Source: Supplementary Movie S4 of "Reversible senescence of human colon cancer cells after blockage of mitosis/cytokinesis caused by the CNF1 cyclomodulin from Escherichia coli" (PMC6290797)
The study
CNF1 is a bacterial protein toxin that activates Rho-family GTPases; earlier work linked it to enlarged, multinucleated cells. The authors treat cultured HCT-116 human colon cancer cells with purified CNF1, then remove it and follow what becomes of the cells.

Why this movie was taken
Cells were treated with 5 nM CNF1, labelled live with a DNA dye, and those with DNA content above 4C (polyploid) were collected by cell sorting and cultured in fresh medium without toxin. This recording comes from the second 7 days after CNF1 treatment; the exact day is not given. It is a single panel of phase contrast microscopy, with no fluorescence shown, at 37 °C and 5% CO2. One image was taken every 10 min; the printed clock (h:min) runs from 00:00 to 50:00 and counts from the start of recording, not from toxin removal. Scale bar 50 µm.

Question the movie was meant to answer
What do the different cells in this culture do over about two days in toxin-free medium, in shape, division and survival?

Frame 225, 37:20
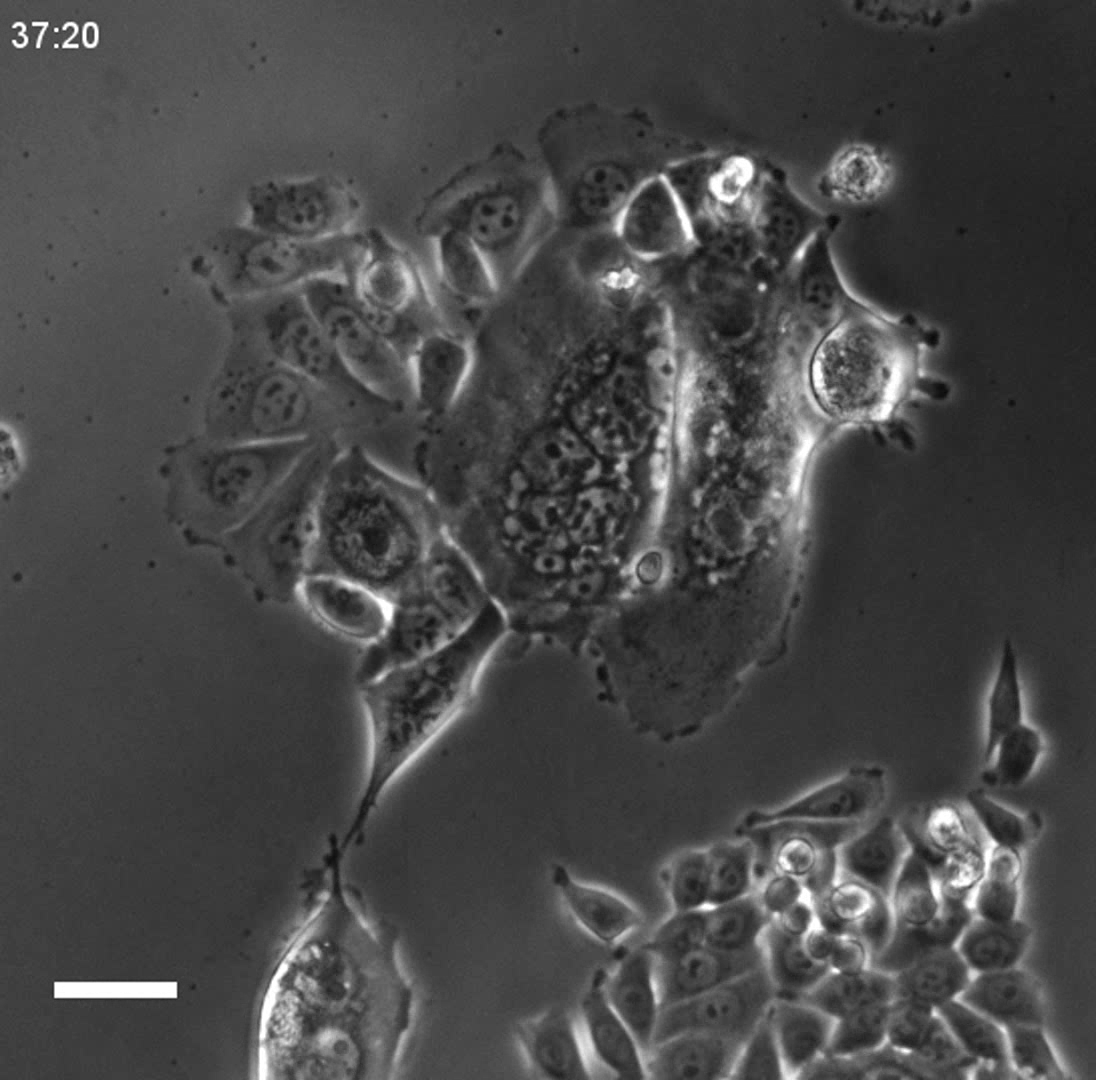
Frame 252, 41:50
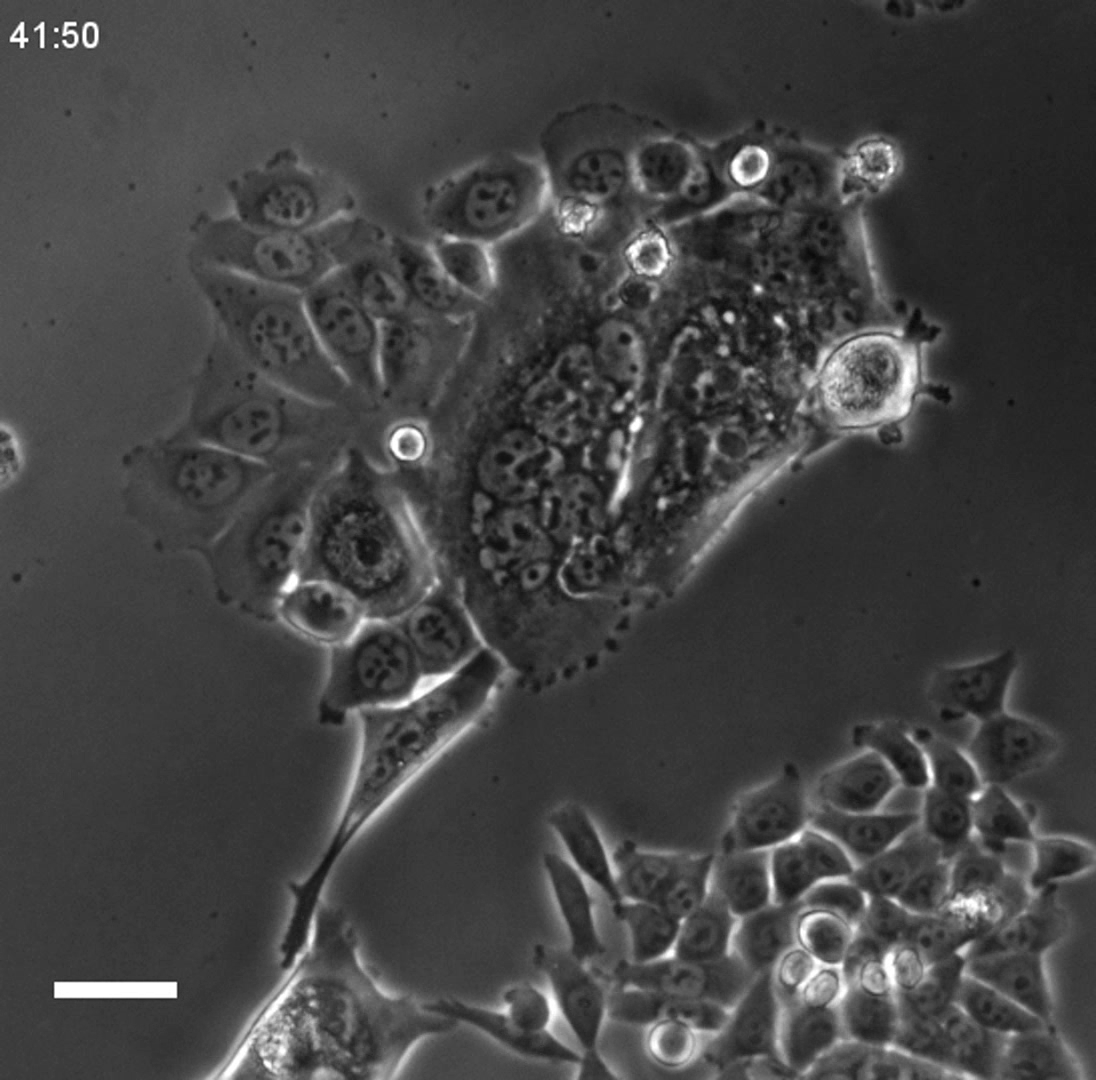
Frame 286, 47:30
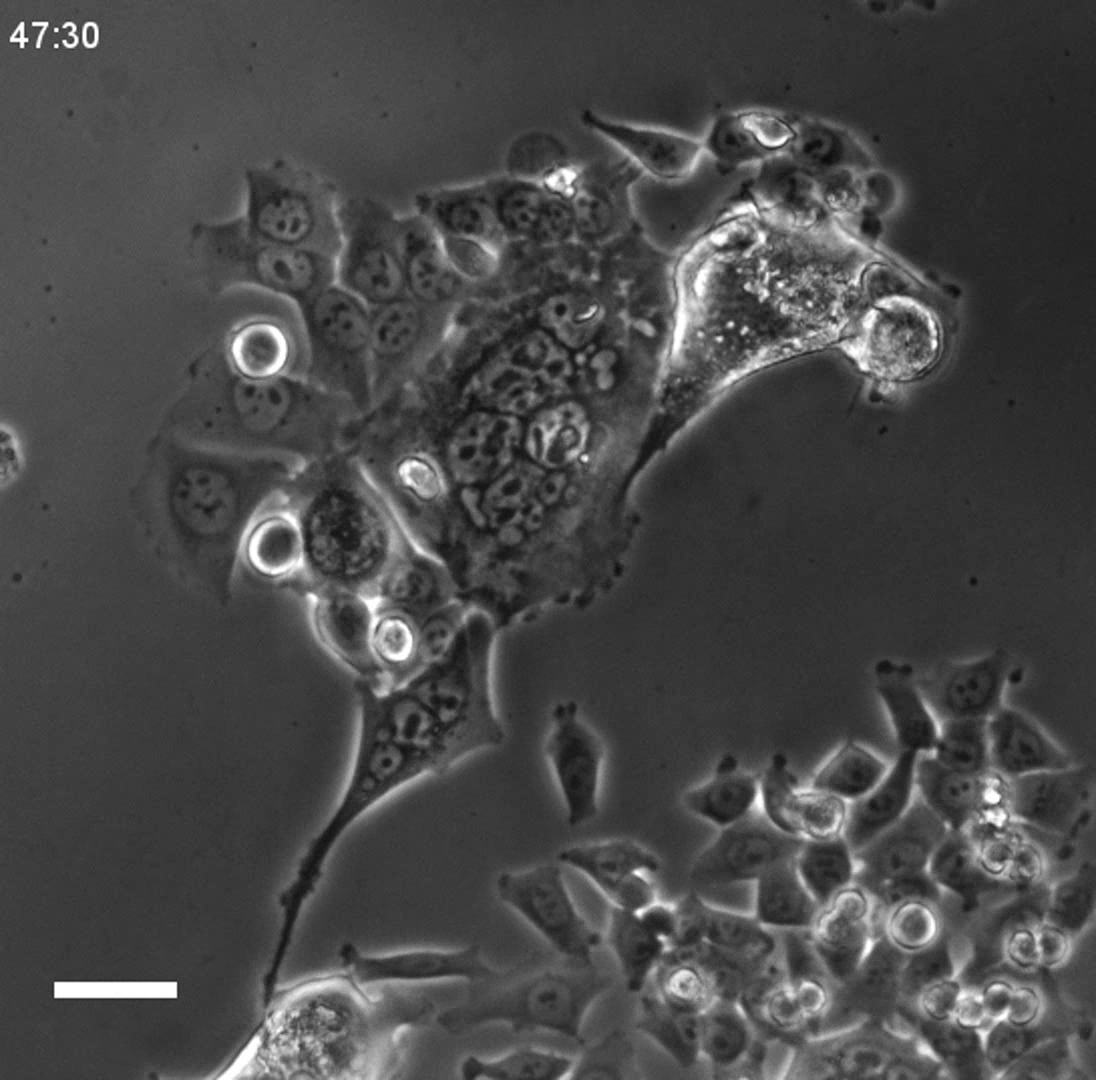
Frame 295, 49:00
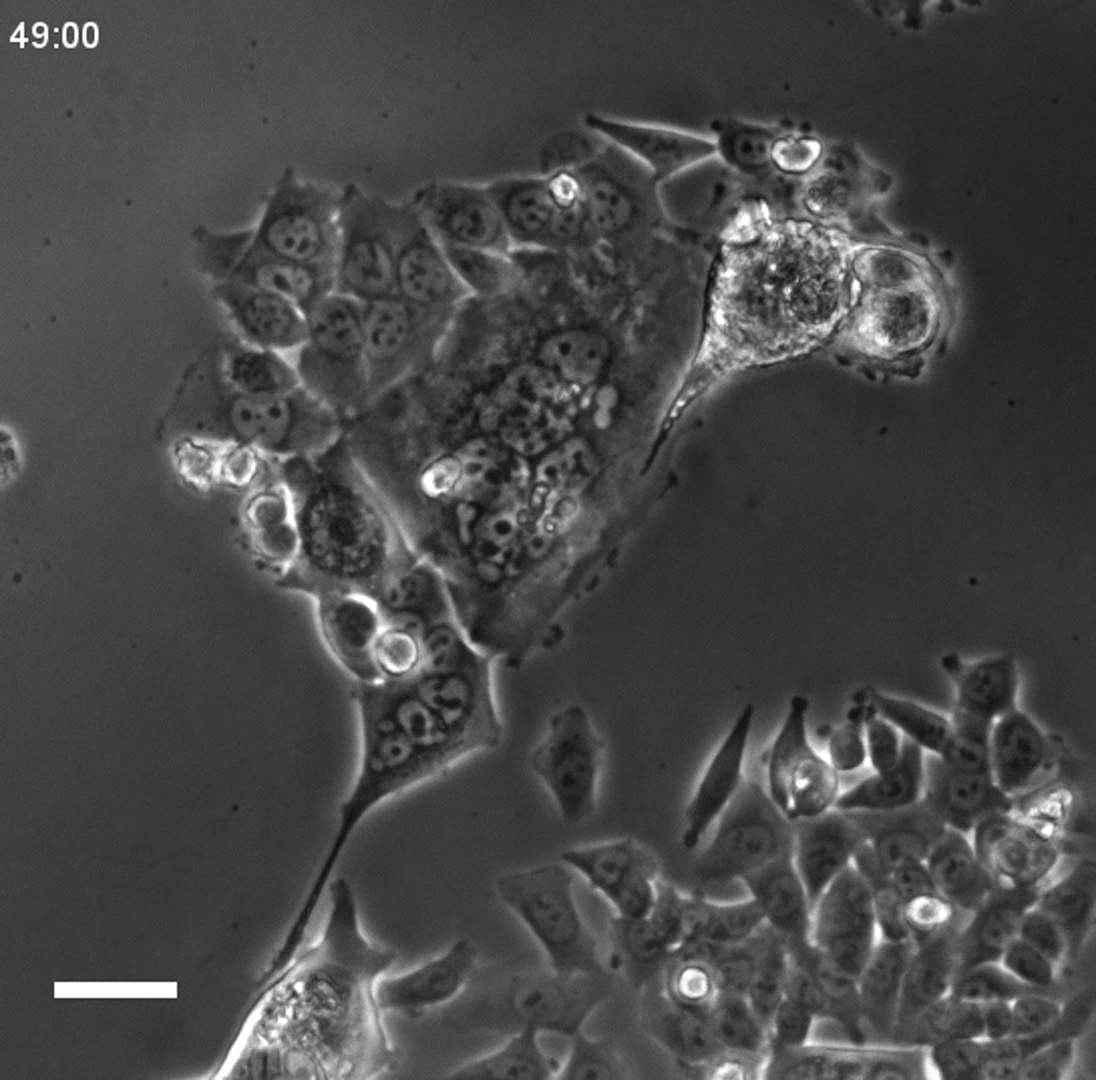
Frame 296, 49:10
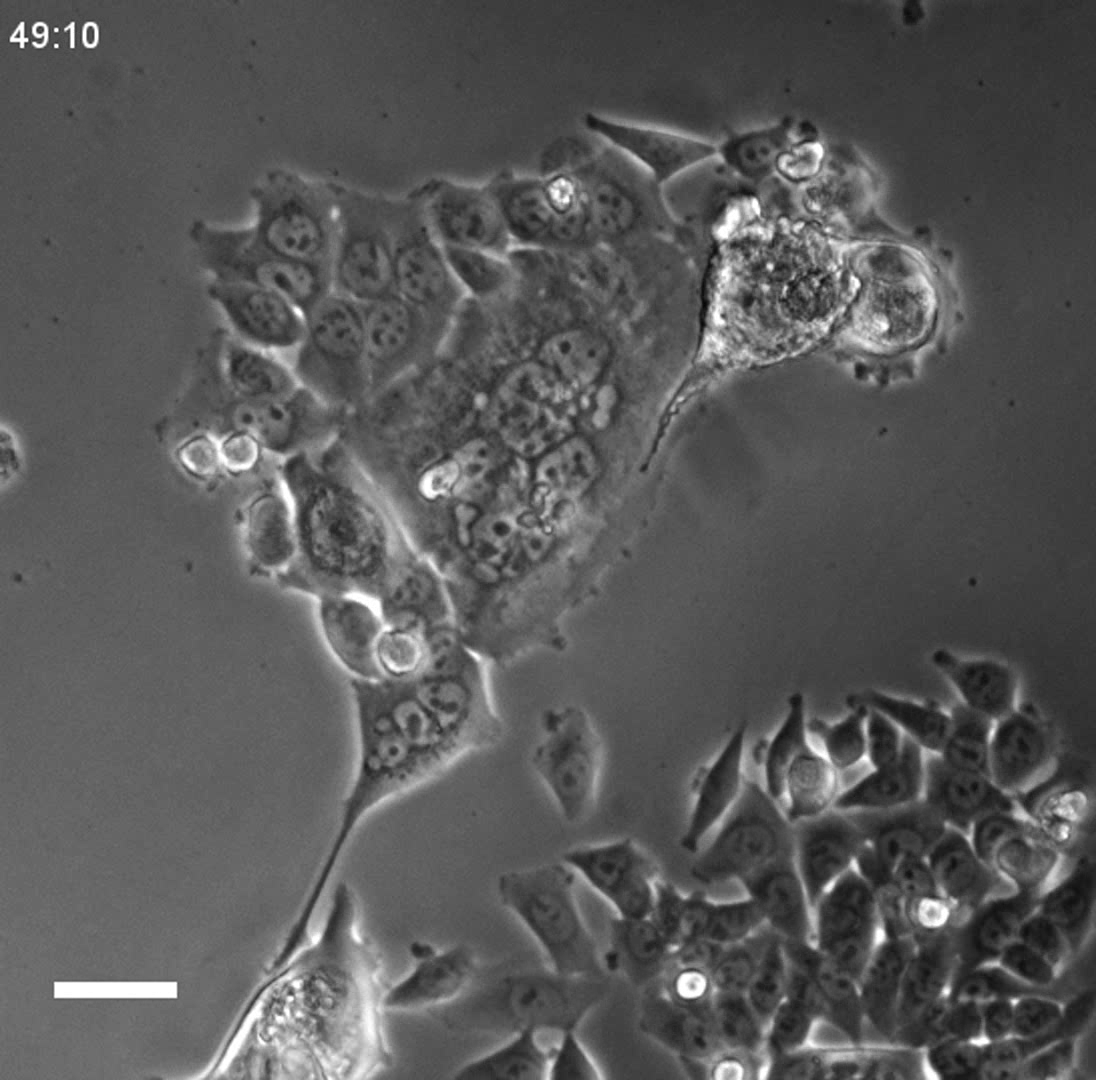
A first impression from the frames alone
Cell-in-cell sequence: a spotted body rounds, crumples and is followed by a vesicle over a nucleus. Seen: a dark, bright-edged body with nucleolus-like spots lies within the giant's outline near 41:00, rounds and brightens at about 42:30–42:50, crumples by 44:10–45:40, then a ring-like vesicle overlies a nucleus at 47:00–47:30 and becomes several small vesicles by 48:30. Established: CNF1 gives other epithelial cell lines an ability to ingest particles, and Rho-driven cell-in-cell invasion (entosis) ends in death and breakdown of the inner cell. Inference: an internalised small cell may be dying and being digested. The link between the crumpled body and the later vesicle is a guess.

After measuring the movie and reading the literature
Small cell roams a giant, dies, shrinks away
In one event, a small cancer cell appears to slip into the outline of a giant multinucleated neighbour, move about among its nuclei for roughly 26 hours, and then collapse at the giant's edge, after which its probable remains appear as shrinking bubbles over one of the giant's nuclei; the film cannot show whether it was inside the giant or only above or beneath it.

In this culture, giant multinucleated colon cancer cells live among small dividing ones. The first reader noticed a spotted body at the lower edge of one giant that rounded, crumpled and seemed to be followed by a vesicle over a nucleus. The sequence is there, once: one event, one giant, one movie. Whether the small cell was ever inside the giant, and whether it was digested, cannot be tested on a single phase-contrast plane.

The body is a small cell with its own nucleoli, lying where two giants meet. It rounds within one 10-minute interval at 42:30, does not divide, and collapses into a dark, scalloped outline with a tiny doublet at its pole.

The link the reader called a guess is now probable rather than proven. Between 46:10 and 46:30 the outline and doublet shift the same way, by hand-read 27 and 19 µm, and a ring appears over a nucleus as the outline vanishes. Against it, their spacing changes, automatic tracking failed at the jump, the nucleus could not be registered in the key frame, and the template that found no earlier vesicle also loses the visible one within 30 minutes. The ring then gives way to smaller ones, hardly distinct at the end.

Traced backwards by eye, a small cell appears to enter the giant's outline from the colony above at 15:10-16:30 and to move among the nuclei for about 26 hours. Two short stretches, near 30:30 and 37:00, are uncertain.

A spread, roaming cell that reaches the open seam between giants fits crawling beneath the giant better than classical entosis, in which filmed inner cells first round up. After death, uptake and debris dragged above or below remain about equally possible. Another corpse on the same giant was not taken up, and two corpses in Movie 3 persisted for over 35 hours. No repeat was seen in sampled frames of three other movies, though none has a comparable setting.

The paper does not mention it. Two panels of its figure fall in the roaming phase and one after the collapse, all without a mark on this cell. Drug-senescent breast cancer cells are known to engulf neighbours and leave empty-looking, shrinking vacuoles. What is left as new is one possible case beside a post-toxin colon giant, with an apparent day of free movement first. One event says nothing about the toxin's role.

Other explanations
1. Entosis or long emperipolesis-like residence, live cell inside throughout (30%). For: about 26 h within the outline, seen between nuclei, bright crescents could be vacuole space. Against: spread, motile shape and contact with the open seam at 231-235.
2. Crawling and dying beneath, or lying on top, never engulfed (about 35%). For: nucleoli overlap a host nucleus at 211-218, so heights differ; corpses elsewhere are not taken up. Against: jump of about 60 px onto the nucleus and breakdown into small rings.
3. Dark oval is a hole through the giant that closes at 279 (about 10%). For: lumen as dark as substrate. Against: cytoplasm reads the same; a similar-sized ring reappears near the same doublet.
4. The vesicle is unrelated, for example a macropinosome (about 15%). For: the link is hand-read and the motion not rigid. Against: oval vanishes as ring appears, in line with its path.
5. Mitotic rounding at 256 (under 5%). Against: no division, crumpling for more than 3 h.
6. Spotted body is a host nucleus or micronucleus (about 5%). Against: cell body, processes, apparent entry from the colony.
Rivals concern different steps and do not sum to 100%.

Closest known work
PMC10669708 (nearest; passages opened): doxorubicin-senescent p53-wild-type MCF7 cells engulf neighbours and break them down in a large vacuole over 48 h; vacuoles look empty, match medium density, persist 12-15 h, then shrink. Same: large arrested host, collapsed cell followed by a shrinking, empty-looking vesicle. Differs: breast line, drug, much larger and longer-lived vacuole, internalisation shown. Left as new: one event near a post-CNF1 colon giant, with an apparent day of free movement first.
PMC5624876 (passages opened): entosis in adherent A431 and MCF7; of 13 filmed MCF7 inner cells 9 were degraded, 4 left the vacuole. Same: homotypic, attached cells. Differs: inner cell first rounded, here spread and motile.
PMC9632905 (passages opened, a check, little relevant returned; abstract): engulfment by senescent human and mouse tumour cells with actin and phosphoinositide steps.
PMC5505699 (abstract only): mitosis-driven entosis, enhanced by Cdc42 depletion; CNF1 activates Cdc42, so not a direct prediction.
PMC11269155 (abstract only): lists cannibalism among routes to polyploid giant cells.
PMC9102690, PMC10418304 (abstracts only): entosis ends in inner-cell death or survival.

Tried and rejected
Template tracking of the doublet failed at 278-279; hand positions used. Host-nucleus registration unreliable from 279 (r 0.62 or less). The vesicle template loses the visible vesicle after 282, so its negative result before 280 is weak. Lumen brightness was uninformative. The second corpse was examined as a repeat and rejected. The round refractile body between the giants at 210-231 was considered as the precursor, but it coexists with the spotted cell at 219-231; whether it adds to the later debris is not excluded. No direct report for CNF1 appeared in the two CNF1 searches.

